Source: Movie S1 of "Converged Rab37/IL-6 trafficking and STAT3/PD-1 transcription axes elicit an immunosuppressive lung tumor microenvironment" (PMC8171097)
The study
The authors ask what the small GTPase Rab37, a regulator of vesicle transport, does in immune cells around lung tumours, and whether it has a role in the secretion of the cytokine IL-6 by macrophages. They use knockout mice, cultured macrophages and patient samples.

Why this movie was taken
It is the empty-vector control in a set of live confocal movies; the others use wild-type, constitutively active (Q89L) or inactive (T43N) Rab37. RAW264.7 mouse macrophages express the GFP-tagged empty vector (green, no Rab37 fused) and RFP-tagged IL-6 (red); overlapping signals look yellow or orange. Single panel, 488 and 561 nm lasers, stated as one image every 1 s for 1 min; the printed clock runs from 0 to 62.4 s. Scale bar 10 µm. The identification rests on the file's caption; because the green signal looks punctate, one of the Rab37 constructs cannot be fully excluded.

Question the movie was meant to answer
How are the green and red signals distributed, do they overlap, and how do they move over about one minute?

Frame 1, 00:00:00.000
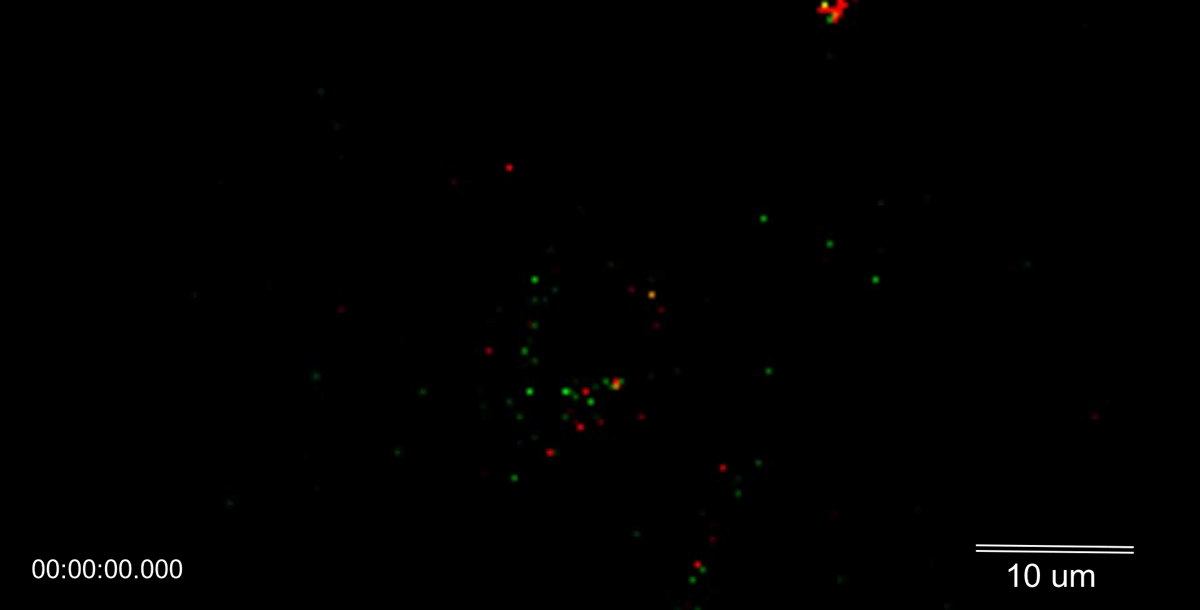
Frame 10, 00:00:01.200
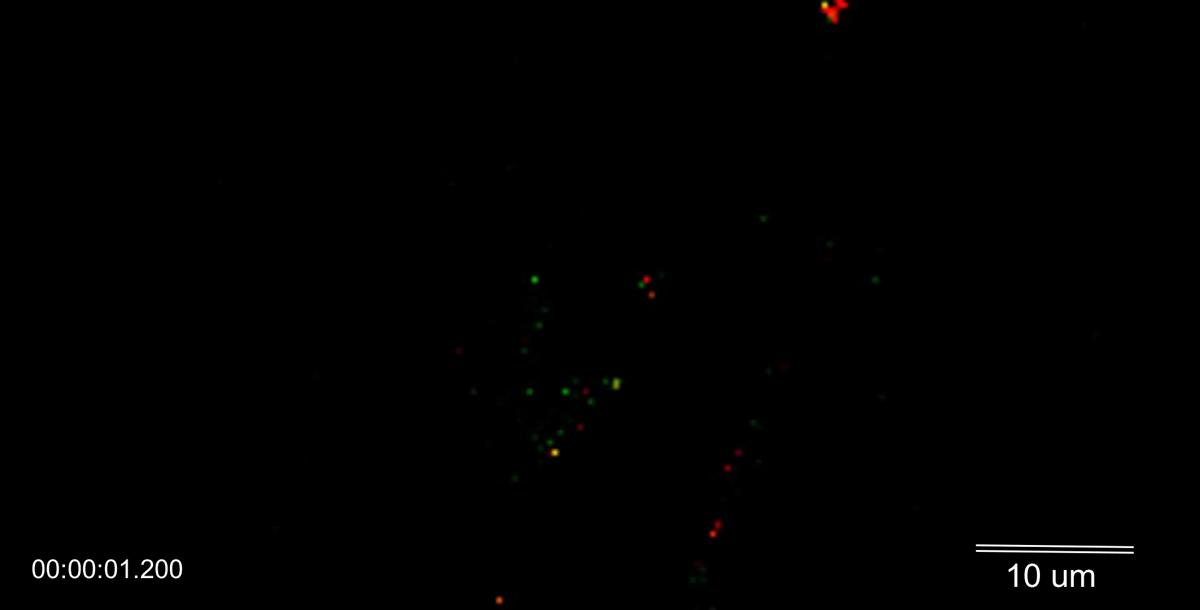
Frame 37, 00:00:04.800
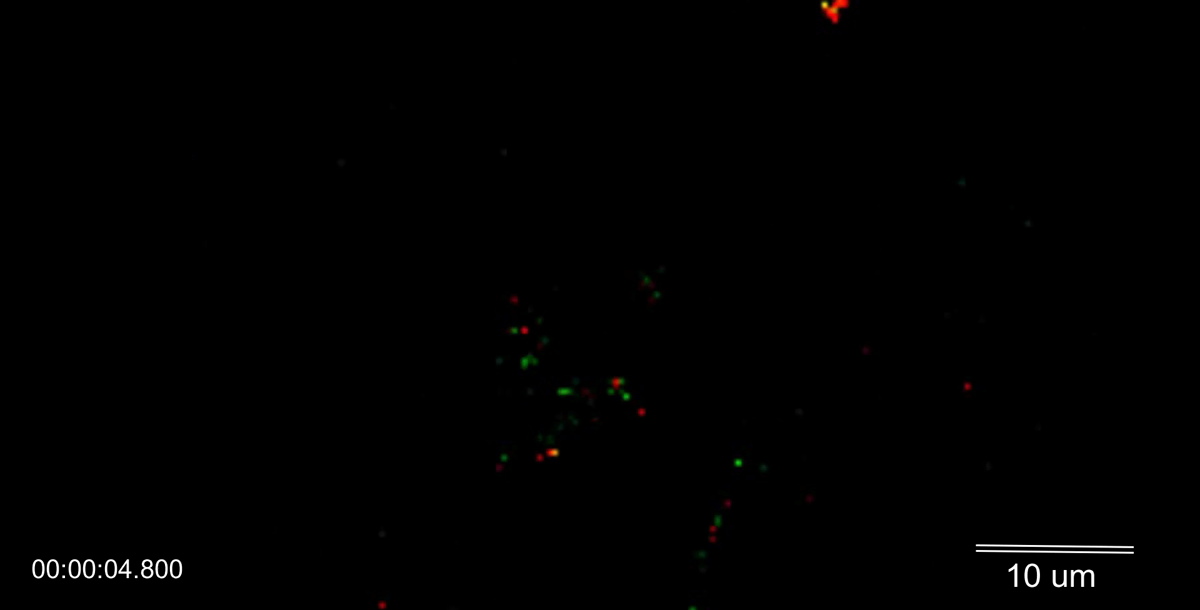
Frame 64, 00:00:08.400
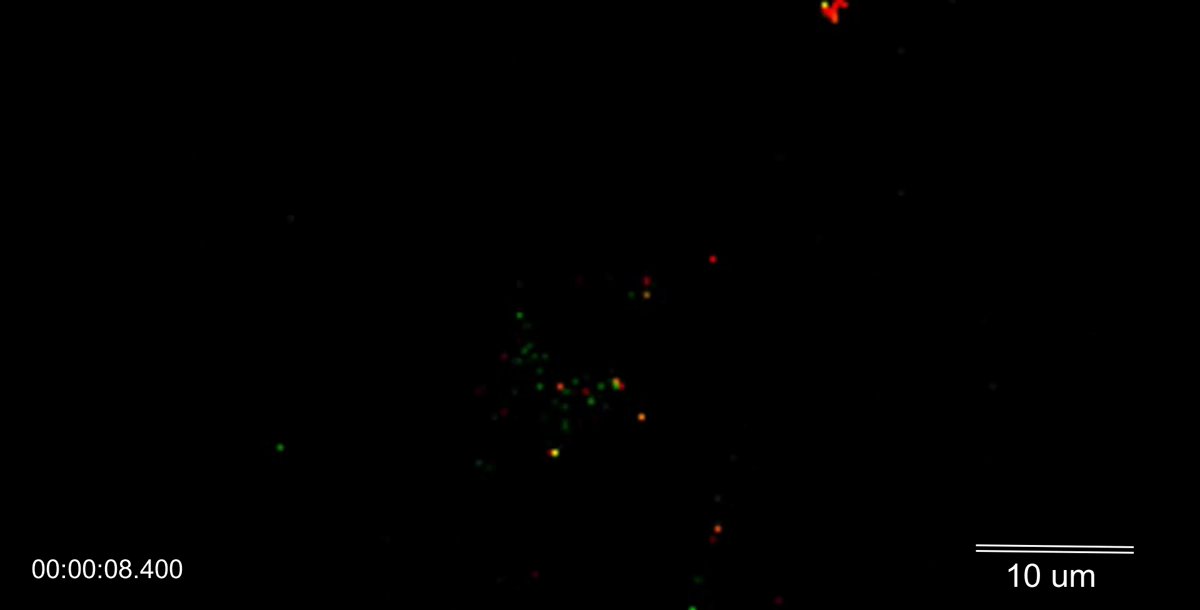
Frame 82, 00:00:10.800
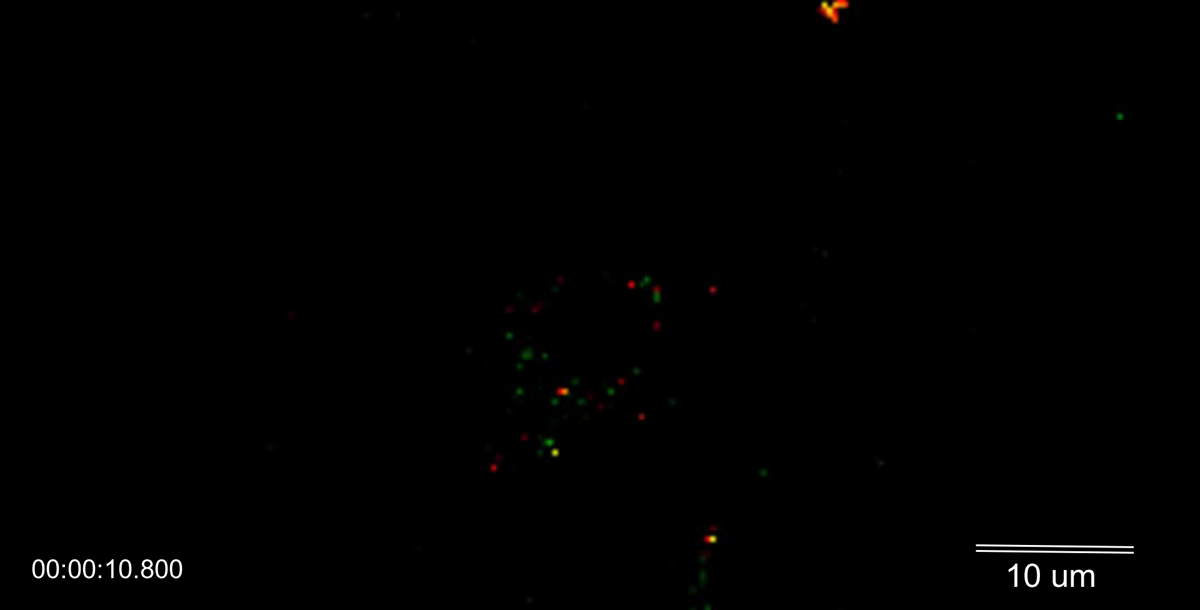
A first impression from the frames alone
Many 'puncta' may be sparse detections from dim, static membranes instead of individual vesicles. Seen: most spots are about the same size, near one native pixel, on a fully black background. They come and go inside unchanging neighbourhoods, with no continuous runs. Inference not tested in the notes: a dim, nearly stationary Golgi, ER or endosomal network, or autofluorescence, sampled with few photons and then cut by a threshold would give this picture. Turnover would be sampling noise, label exchange at one site would be independent flicker, and apparent hops would be unrelated detections. A few sites that stay bright for 10 s or more would remain as real bright compartments.

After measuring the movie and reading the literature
Most "vesicle" dots look like single light detections
In four films of macrophages (one field each) most brief coloured dots behave like isolated detector events from a dim, slowly changing compartment around the nucleus, spread over two successive images by averaging, so their blinking and one-step hopping do not by themselves show vesicle traffic.

The tests that would settle this (raw files, single-label and untransfected controls, brighter imaging) cannot be run here. There is one field per construct, from compressed, clipped video. Within that, the first reader's suspicion largely holds for this macrophage, with one correction: the underlying compartment is dim but not static.

The movie has 53 images 1.2 s apart. Isolated dots are single native pixels on a 0.31-um lattice. In S1, 92 of 107 green and 61 of 69 red isolated events last exactly two images; in S4, 296 of 301 and 103 of 106, at equal brightness and starting on odd and even images alike. S3 (162/222 green) and S2 (52/82) obey less strictly. No vesicle is expected to do this; a sliding two-image average of one-off detections does. That model rebuilds S1 with 1-2% residual, against 19-24% when image order is shuffled, although it predicts too few faint one-image runs.

In the control cell, isolated dots match off-cell events in brightness (small samples) and in light spread to neighbouring pixels (0.10 versus 0.07-0.11), whereas simulated vesicles of a few photons spread 0.27 or more. One-pixel hops occur 1.03-1.10 times as often as after time-shuffling. Summed images show a granular perinuclear structure around an empty nucleus in both colours. TIRF movie S5 behaves as resolved objects should.

Against a static, memoryless picture: bright pixels vary slowly beyond sampling noise, lag-1 and neighbour pairs exceed the shuffle, and first- and second-half maps correlate only 0.39 red and 0.56 green after noise correction. Real bright sites change over roughly 10-40 s.

In the control, yellow pixels are as frequent when red and green come from images 2-7 s apart (1.64 each; 1.30 versus 1.19 at a higher threshold). In the Rab37 movies 81-86% are explained likewise; the remainder is an upper bound because decoded green leaks into red. Map overlap is 0.78 in the control, 0.75 in wild type, 0.76 in T43N, but 0.87 in Q89L and 0.96 in the wild-type main cell, so an effect of Rab37 on the shared map is not excluded. Green avoiding the nucleus is unexpected for free GFP; autofluorescence, bleed or mislabelling are untested.

The paper reads these movies as uptake, release and faster trafficking, with no confocal quantification or averaging in the passages and figure I saw. The movies alone do not establish that reading; its fixed, biochemical and EM evidence is untouched. That a few bright pixels can resemble photon noise is known (PMC4273251): this is a new case of a known kind.

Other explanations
1. Individually resolved, trafficking vesicles (about 5% for most dots in S1, 15% in S2/S3). For: immuno-EM and fixed images in the paper; persistent bright sites; the lag-1 and neighbour excesses above. Against: two-image rule, no neighbour light beyond off-cell events, no hop excess; simulated vesicles of 3-8 photons/image give neighbour excess 0.27-0.46 and hop ratios 1.1-1.45. Limits: a static simulation gives hop 1.07, and fast vesicles (0.5 um2/s) have a flat variogram too, so neighbour light is the deciding test. Vesicles yielding under about 0.5 photon per image (excess 0.074) cannot be told from a map; then no dot is one vesicle's track. 
2. Codec carry-over or duplicated frames. Rejected as main cause: unchanged 16-px signal blocks are 3-9% in S1, under 3% in S2-S3, but 5-15% in S4; starts show no parity. It adds error. 
3. Recursive (exponential) filter: rejected, events are equal-equal-zero. 
4. Pure detector noise: rejected for the cell, as detections concentrate in a nucleus-excluding map. 
5. Autofluorescence or red-to-green bleed rather than GFP as a major part of S1 green: open (about 50%). For: empty-vector GFP should be diffuse and enter the nucleus, yet green excludes it and matches red (map overlap 0.78, CI 0.71-0.91; 4-px shift 0.04). Not testable here. Mislabelling is also possible, though Figure 2J's 0-s inset matches frame 1 by eye.

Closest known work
Nearest, opened (passages): PMC4273251, which states that in fast low-light two-photon imaging small particles can be a few bright pixels closely resembling photon noise. Same principle; it concerns denoising nanoparticles in tissue. 
PMC11228276 (opened, passages): photon counting with reconstruction of Golgi/TGN from photon density, noting that tracking single vesicles is not easy; deliberate and calibrated. 
PMC8690922 (opened, passages): same group, Rab37/CHI3L1 live confocal in RAW264.7 read as vesicles; no noise analysis in passages read. 
PMC12632838 and PMC9618187: search results only, not opened. 
Left as new: only the application to these movies, namely that the dots' roughly 2.4-s persistence is a sliding average and that control yellow matches a time-shifted pairing. I found no published reanalysis in a limited search.

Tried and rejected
Codec block carry-over as the source of persistence. Duplicate-frame pairing (no parity). First TIRF control used wrong image boundaries (4 images); redone in a check. Lattice search on unselected spots gave weak, inconsistent pitch, replaced by isolated spots. Fano factor versus mean does not stay constant as simple compound Poisson predicts (S1 red about 30 to 160 from dim to bright pixels); I did not use it because selection by mean and cut-off bias dim bins and clipping affects bright ones, but it is not positive support. Neighbour ratios versus shuffle suggest blur until calibrated on off-cell events. Overlap without the colour-leak rule was replaced by the stricter 0.78. The claim that Rab37 movies have the same overlap as the control was dropped.

